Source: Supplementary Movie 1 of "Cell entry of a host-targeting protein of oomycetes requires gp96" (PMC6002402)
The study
The authors examine SpHtp3, a protein secreted by the fish-pathogenic oomycete Saprolegnia parasitica, and ask how it interacts with host cells and what happens to it there. They use recombinant SpHtp3 fused to the red fluorescent protein mRFP and cultured trout fibroblast cells (RTG-2).

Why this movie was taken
To follow SpHtp3 under infection conditions. Living RTG-2 cells were incubated for 1 h with 3 µM SpHtp3-mRFP at pH 5.5, washed extensively, then challenged with S. parasitica cysts for 3 h before confocal recording. Left panel: DIC, optical slice 6, showing fish cells and S. parasitica hyphae. Middle: mRFP fluorescence (red, the added SpHtp3-mRFP), a sum projection of 10 optical slices, used so that signal moving between focal planes is still captured. Right: merge. 70 frames, about 1 min apart; the printed clock runs from 00:00:00 to 01:11:50. Scale bar 40 µm.

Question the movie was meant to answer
Does the SpHtp3-mRFP signal in the fish cells change over time in the presence of the pathogen, and does this differ between cells with and without direct hyphal contact?

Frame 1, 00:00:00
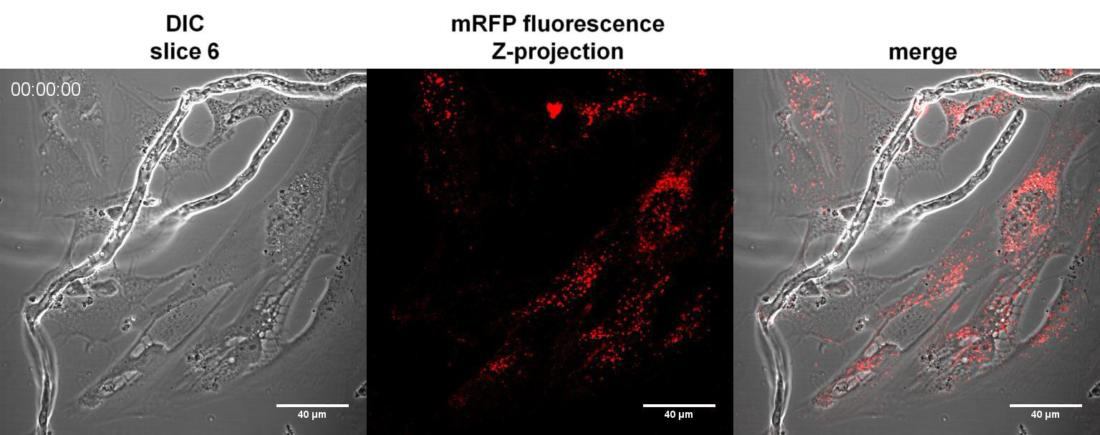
Two organisms share this dish: trout fibroblasts (RTG-2), flat and adherent, and *Saprolegnia parasitica*, whose hyphae extend by turgor-driven growth at their tips. A thick, cytoplasm-filled hypha already runs across or against several fibroblasts, while a branch with a rounded tip reaches through the cell-free gap toward another. The fibroblasts toward the lower right have no visible hyphal contact, so they provide a comparison within the same field.

The fibroblasts took up SpHtp3-mRFP before the cysts were added, so the signal reports that preloaded protein, not effector newly secreted by the hyphae. It sits in discrete puncta, crowded around the nucleus in the brightest cell and leaving the nuclear region comparatively dark. This fits cargo held in endosomes or lysosomes, with no obvious diffuse cytosolic or nuclear pool. Loading differs between cells: the granular fibroblast under the main hypha has few puncta, though one frame cannot say whether it lost protein or took up little. One large, intense body beside the hyphal bend is probably aggregated protein or debris.

The experiment asks whether the pathogen makes vesicles release this cargo. Escape should turn puncta into diffuse signal; degradation, secretion or bleaching would instead dim them without a matching cytosolic gain.

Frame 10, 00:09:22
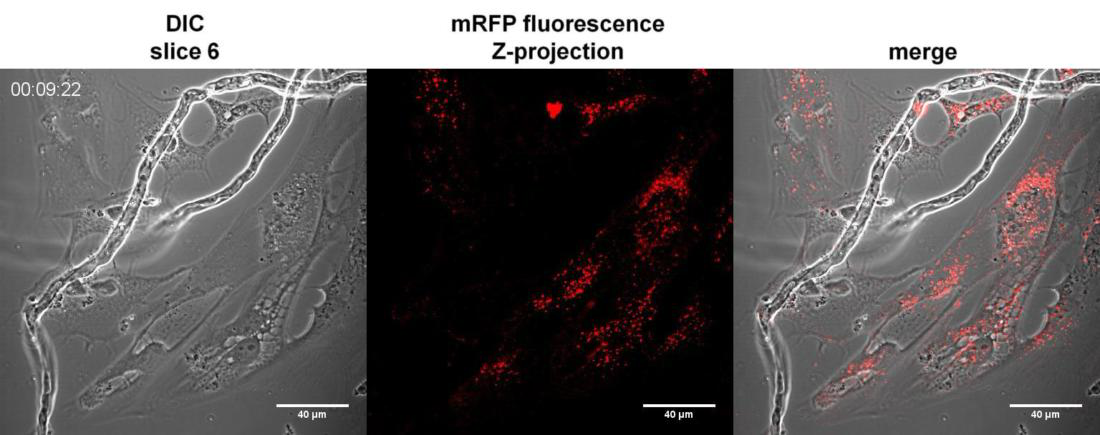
The *Saprolegnia* branch keeps extending at its tip: it reaches the older hypha within about two minutes, is emerging beyond it by five to six, and has left the field by about eight. That is nearly 4 µm/min, fast polarized growth that needs sustained turgor and delivery of wall material to the apex. The two hyphae cross without obvious fusion. As the branch passes the end of the upper fibroblast, that cell's broad margin draws back, leaving a thin spike beside the hypha, so contact may locally disturb its adhesion.

The fibroblasts still hold SpHtp3-mRFP as separate puncta, with no visible conversion to diffuse cytosolic or nuclear signal. Puncta shift within the bright cell and gather more compactly in the neighbouring one, probably through motor-driven endosome transport along microtubules. The upper cell has lost about a tenth of its signal and most others only a few percent, a difference still too small to interpret.

One fibroblast at the lower right, without visible hyphal contact, starts to withdraw its edge. The margin becomes scalloped, bowing into the cell between points that stay anchored. Such inward arcs form in other cells where tension pulls the edge between adhesions (PMC8391736), so this is probably contraction, not protrusion.

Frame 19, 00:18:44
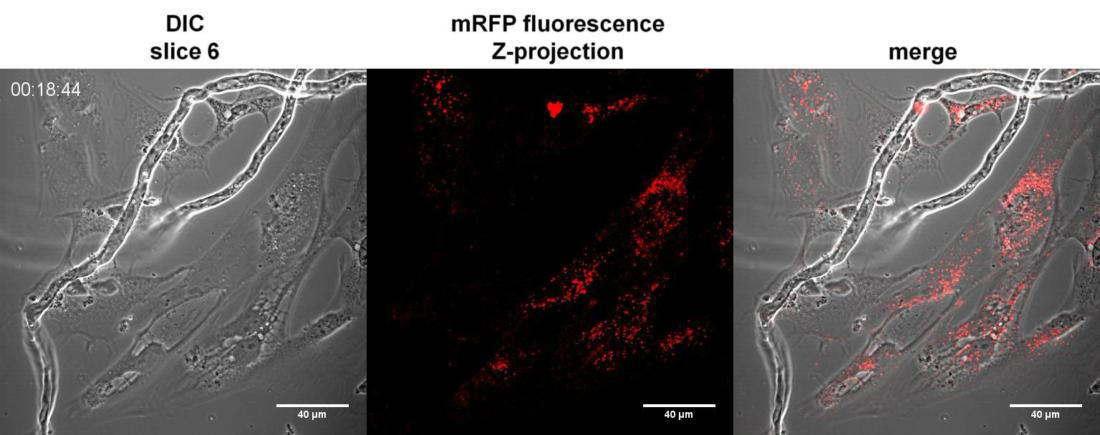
The lower-right fibroblast, which still has no visible hyphal contact, completes its retraction. The inward bays in its margin deepen until about 11 min, then its anchored points give way over the next two to three minutes, a strand linking it to the neighbour at the field edge stretches and breaks, and by 14-15 min the cell is a dense, narrow spindle. This sequence fits actomyosin tension outlasting adhesion. Migration, stress from the imaging or medium, or diffusible pathogen products could each trigger it. The cell keeps its SpHtp3-mRFP in puncta, now packed closer together, so this large shape change brings no visible cargo release.

In the fibroblast in the middle of the field, the compact cluster loosens into a streak along the cell's long axis, consistent with two-way vesicle transport along microtubules. The brightest cell keeps its perinuclear cap, with sparser puncta over the nuclear area.

The hypha-contacted upper cell begins to stand apart. It stays punctate, but its signal is down to about 72% of the starting value, while well-loaded cells without clear contact keep 90-98%, and no diffuse gain replaces the loss. Puncta in another fibroblast, beside the crossing at the field's upper edge, also largely disappear; that cell body withdraws from view, so loss and movement cannot be separated.

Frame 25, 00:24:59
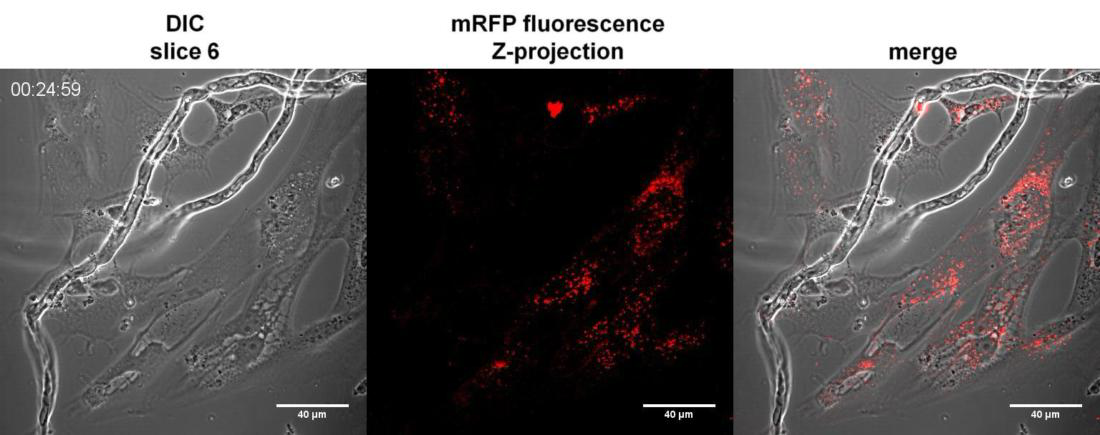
The hypha-contacted upper fibroblast is losing SpHtp3-mRFP faster than the others. Its puncta stay separate but are fewer and dimmer, with about 57% of the starting signal left, against 80-96% in well-loaded cells without clear contact. Bleaching alone would not pick out one cell under shared illumination. No haze appears in its cytosol, so vesicle leakage diluted through the cell, degradation and secretion all remain possible.

Elsewhere the endocytic system keeps the protein enclosed. In the middle cell, vesicles keep regrouping along the long axis and end in a shorter, denser cluster, so the earlier streak was probably one phase of ongoing back-and-forth transport. The brightest cell keeps its perinuclear cap, slightly thinned, with no diffuse rise in cytosol or nucleus.

The retracted lower-right fibroblast draws out into a longer spindle toward the field edge, which suggests that it remains adherent and is repositioning rather than dying.

Both hyphae keep their course, while their internal granules and vacuoles shift from minute to minute. This fits cytoplasmic streaming in living older segments, which probably supply tips now growing outside the field.

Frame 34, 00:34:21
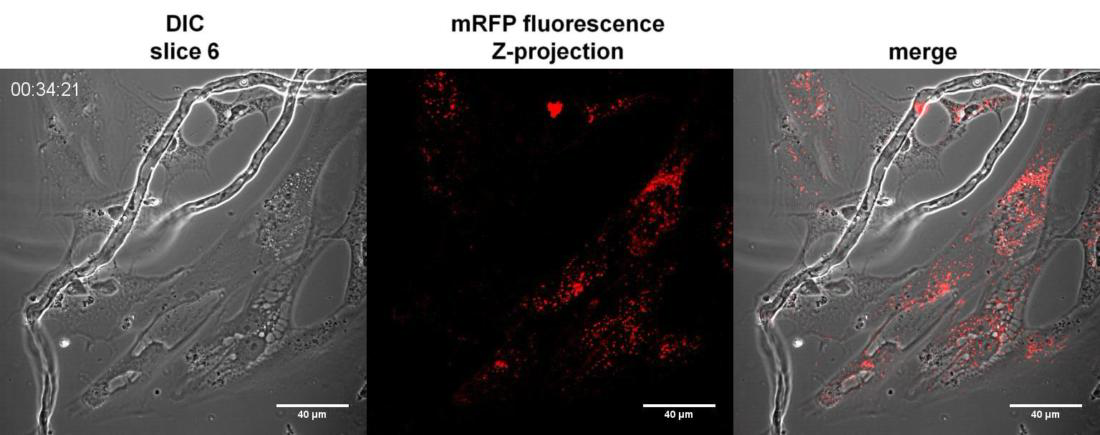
The hypha-contacted upper fibroblast keeps losing SpHtp3-mRFP, down to about 41% of its starting signal now that recording has passed half an hour; well-loaded cells without clear contact keep 78-89%. The losing cell's outline and position hold steady, so it has not moved away from the imaged volume. Its puncta dim and drop out without a visible cytosolic gain, which fits degradation, secretion, or release too dilute to see, but not simple redistribution among bright vesicles.

The other fibroblasts keep the protein inside vesicles and keep rearranging them. In the middle cell, scattered puncta condense toward one focus beside the nucleus. In the vacuolated cell below, they gather closer around the nuclear region, as expected if inward microtubule transport currently outweighs outward movement. The brightest cell keeps its perinuclear cap, with no diffuse signal filling cytosol or nucleus.

A small refractile body crosses over the fibroblasts at roughly 20 µm/min, without lasting effect on their puncta. It is probably a drifting cyst or detached debris; swimming zoospores are far faster.

The hyphae stay in place while their contents continue to shift, so the older segments still appear alive.

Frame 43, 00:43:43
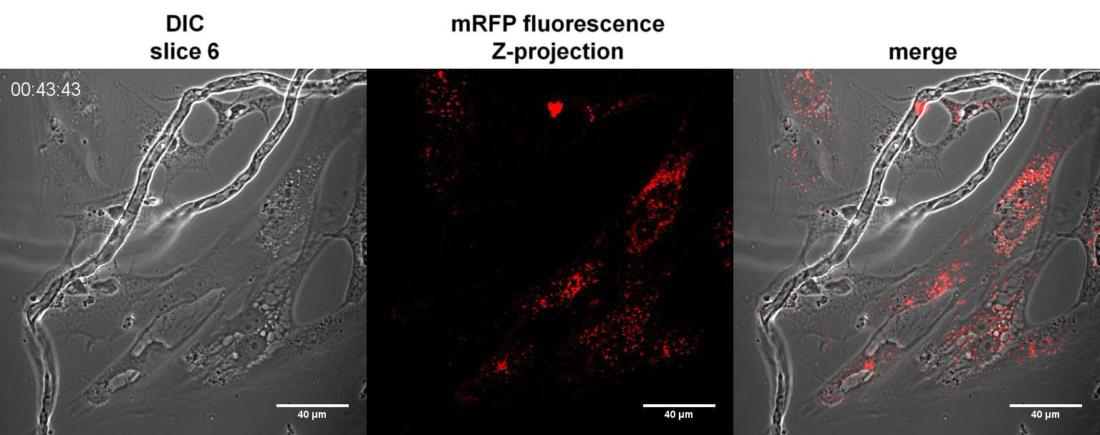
SpHtp3-mRFP continues to disappear from the hypha-contacted upper fibroblast, which now keeps about 29% of its starting signal, while well-loaded cells without clear contact hold 77-86%. The remaining puncta are few and dim, and the space between them does not brighten. With total signal falling so far, the protein is being degraded, exported or diluted below detection, and these frames cannot say which. The cell keeps its outline beside the living hyphae, so this loss happens without visible rupture.

In the brightest cell, traffic mainly changes where vesicles sit. By about 40 min a clearer ring edges the lower nuclear region, with the dense cap still at one side, yet a patch of puncta remains over the nuclear area throughout. In a depth projection those are probably vesicles lying above or below the nucleus, and the lack of an even nuclear haze argues against entry of much protein. In the middle cell, the cluster tightens, stretches and tightens again, consistent with continued two-way transport.

The hyphal contents keep shifting, so both segments still look alive.

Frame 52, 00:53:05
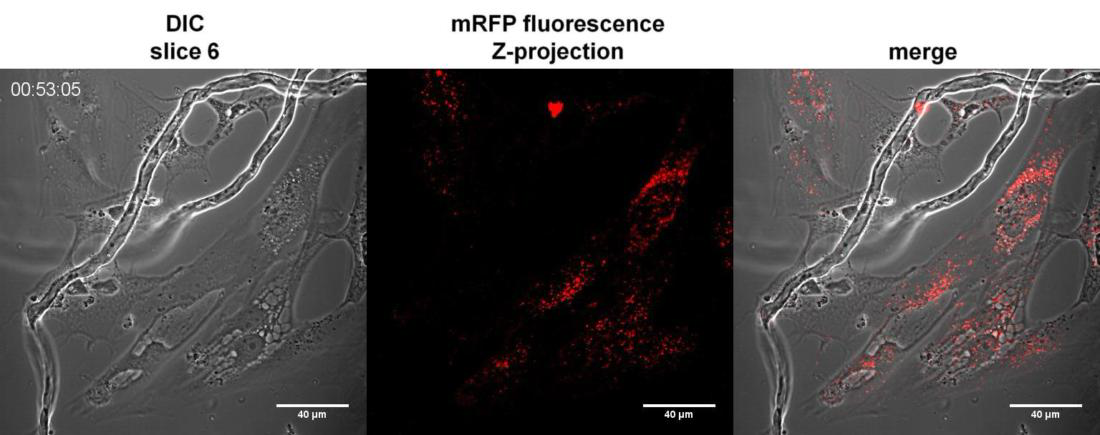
The hypha-contacted upper fibroblast is now nearly emptied of visible SpHtp3-mRFP, with sparse puncta and about 19% of its starting signal. Well-loaded cells without clear contact also weaken a little, but keep 77-81%. That gap is too large for shared bleaching to explain alone and supports a loss associated with contact, although it rests largely on one well-loaded cell. No diffuse gain accompanies it; a release diluted through the cytosol could fall below what the display shows. The intense body beside the hypha keeps most of its brightness, but part of it is saturated, so it is a poor gauge of bleaching.

The other fibroblasts mostly redistribute their vesicles. In the middle cell, the cluster stays fairly compact until about 50 min, then loosens along the cell's long axis, another phase of the two-way transport seen earlier. The lower-left cell's small focus and the retracted lower-right cell's cluster also break into more scattered, somewhat weaker puncta. In the brightest cell, the cap narrows into a crescent beside the nucleus, with a few puncta still over the nuclear area and no even haze.

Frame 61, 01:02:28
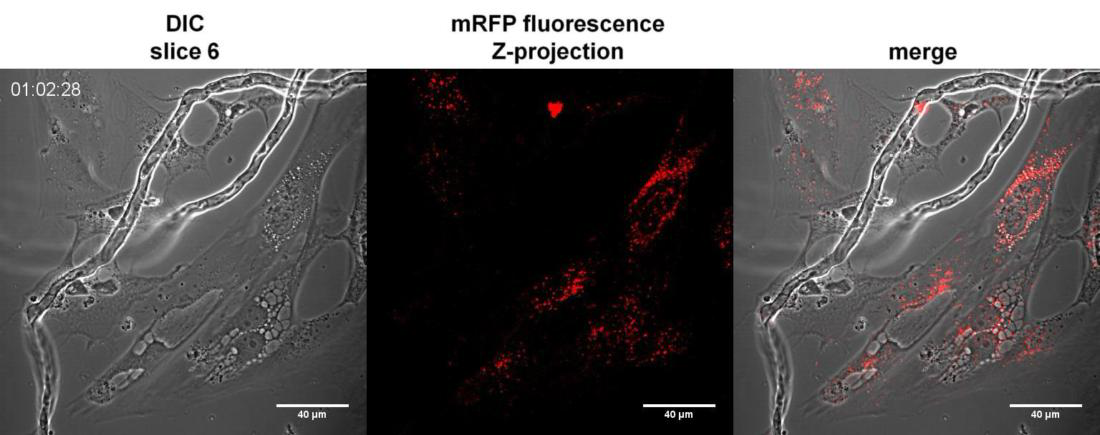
Most fibroblasts still hold SpHtp3-mRFP in vesicles after an hour of recording, and their main activity remains transport. In the middle cell, the loosened streak gathers into a tighter focus by about 56-58 min, spreads slightly, and is compact again at 62 min. The brightest cell keeps a crescent and ring of separate puncta around its nucleus, with a few over it, so neither cell shows the diffuse gain expected from abrupt release.

The vacuolated fibroblast, without visible hyphal contact, has carried vacuoles since the first frame. They now look rounder and better separated, with SpHtp3-mRFP puncta mostly between or beside them. Swelling of endolysosomal compartments under stress is possible, but granules in the brightest cell and even inert debris also sharpen, so a focus change explains part of this.

Loss from the contacted upper fibroblast levels off at about 16% of its starting signal, with few faint puncta left to lose, while well-loaded cells without clear contact keep 70-85% and the far upper-left cell's puncta remain bright. The contrast with contact is strong within this field, but one emptied cell cannot establish its cause.

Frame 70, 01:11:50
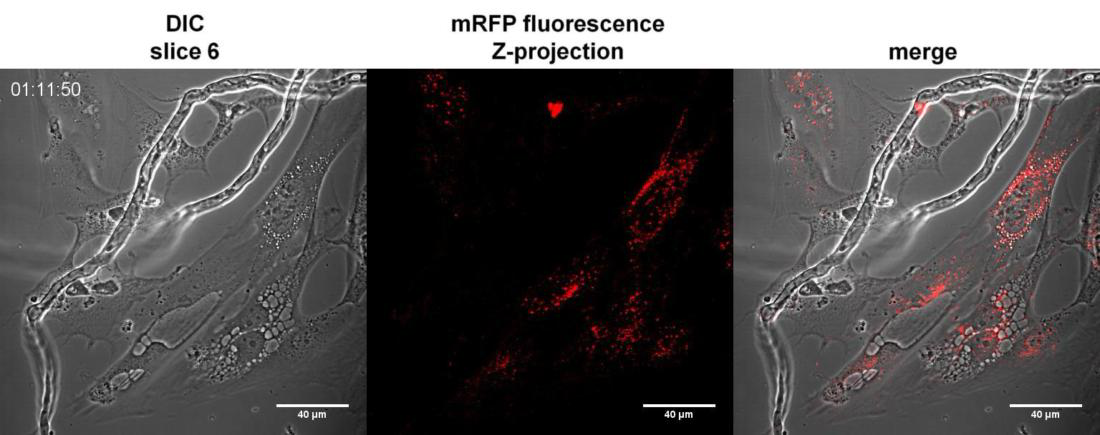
The vacuolated fibroblast, without visible hyphal contact, shows more, rounder compartments through 71 min, including small ones where its cytoplasm earlier looked streaky. Granules in the brightest cell and inert debris sharpen over the same minutes, so better focus accounts for some of this; the rounding of vacuoles already visible earlier makes some real remodelling or swelling likely, perhaps osmotic or stress-related. SpHtp3-mRFP remains as puncta between or beside the vacuoles, so their identity as endolysosomes is unproven.

Transport also continues. The middle cell's vesicles tighten by about 66 min, loosen, then collect again. In the brightest cell, the broad cap thins into a denser line along one side of the nucleus, and puncta occupy the long process.

The contacted upper cell ends with about 15% of its starting signal, as faint puncta. The lower-left and upper-left cells also weaken, but well-loaded cells without clear contact still hold 65-85%. Across the movie, the large loss therefore belongs to the contacted cell, over a smaller general decline, and no diffuse gain accompanies it. Leakage diluted into the cytosol, degradation and secretion remain possible; telling them apart needs more contacted cells and pathogen-free controls.

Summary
*Saprolegnia* hyphae grow among trout fibroblasts that had already taken up SpHtp3-mRFP and hold it in vesicles, probably endosomes and lysosomes. One branch extends at nearly 4 µm/min, crosses the older hypha without obvious fusion between 2 and 6 min, and leaves the field by about 8 min. Contents keep shifting inside the older segments, so these appear alive.

The upper, hypha-contacted fibroblast steadily loses its puncta, while well-loaded cells without clear contact keep most of theirs and move them about. The middle cell's cluster repeatedly tightens and loosens, consistent with two-way microtubule transport. In the brightest cell the perinuclear cap thins to a crescent by 53 min and a dense line by 71 min, with no even haze in the nucleus. The lower-right fibroblast's edge scallops inward between anchored points, then retracts, leaving a spindle by 14-15 min that keeps its puncta. A neighbouring cell, vacuolated from the start, shows rounder vacuoles late in the movie.

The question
Yes, the signal changes, and in this field the change differs with contact. The upper contacted fibroblast falls steadily to about 72% of its starting signal at 19 min, 41% at 34, 19% at 53 and 15% at 71, while its outline stays in place. Well-loaded cells without clear contact still hold 65-85% at the end. Shared bleaching cannot explain that gap. Acidification alone is also unlikely, because red fluorescent proteins of this type stay fluorescent in lysosomes (PMC11864615). Release from vesicles followed by dilution would fit, but no diffuse cytosolic or nuclear gain appears, so release is not shown directly; degradation and secretion remain possible. The faint cells under the main hypha also dim, but start too near the display floor to count for much, and a cell by the crossing moves out of view. The contrast therefore rests essentially on one well-loaded contacted cell.

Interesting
1. The contacted cell empties over about 50 min without rupture, its vesicles fading gradually rather than bursting into a haze. Slow leakage or degradation are my leading guesses. I am sure of the loss, unsure of the mechanism. Raw, unclipped intensities, protease inhibitors, a galectin marker of damaged endosomes and cells loaded with mRFP alone would separate these.

2. A fibroblast without visible contact carries many vacuoles, which look rounder and more numerous from about 62 to 71 min. Part of this is a focus change, since debris sharpens too, so I am only moderately sure of real swelling. In other cells, hypotonic or low-chloride medium produces LAMP-1-positive vacuoles over hours (PMC11599563); pathogen products or acidic medium could also act here. LAMP1 labelling, hypha-conditioned medium and pathogen-free controls would test this.

3. The lower-right fibroblast retracts within about 15 min, without visible contact, then lengthens and survives in outline. Secreted proteases might weaken its adhesions, or it may simply be migrating. Confidence in a pathogen cause is low. Protease inhibitors, labelled adhesions, myosin inhibition and retraction counts with and without pathogen would separate these.

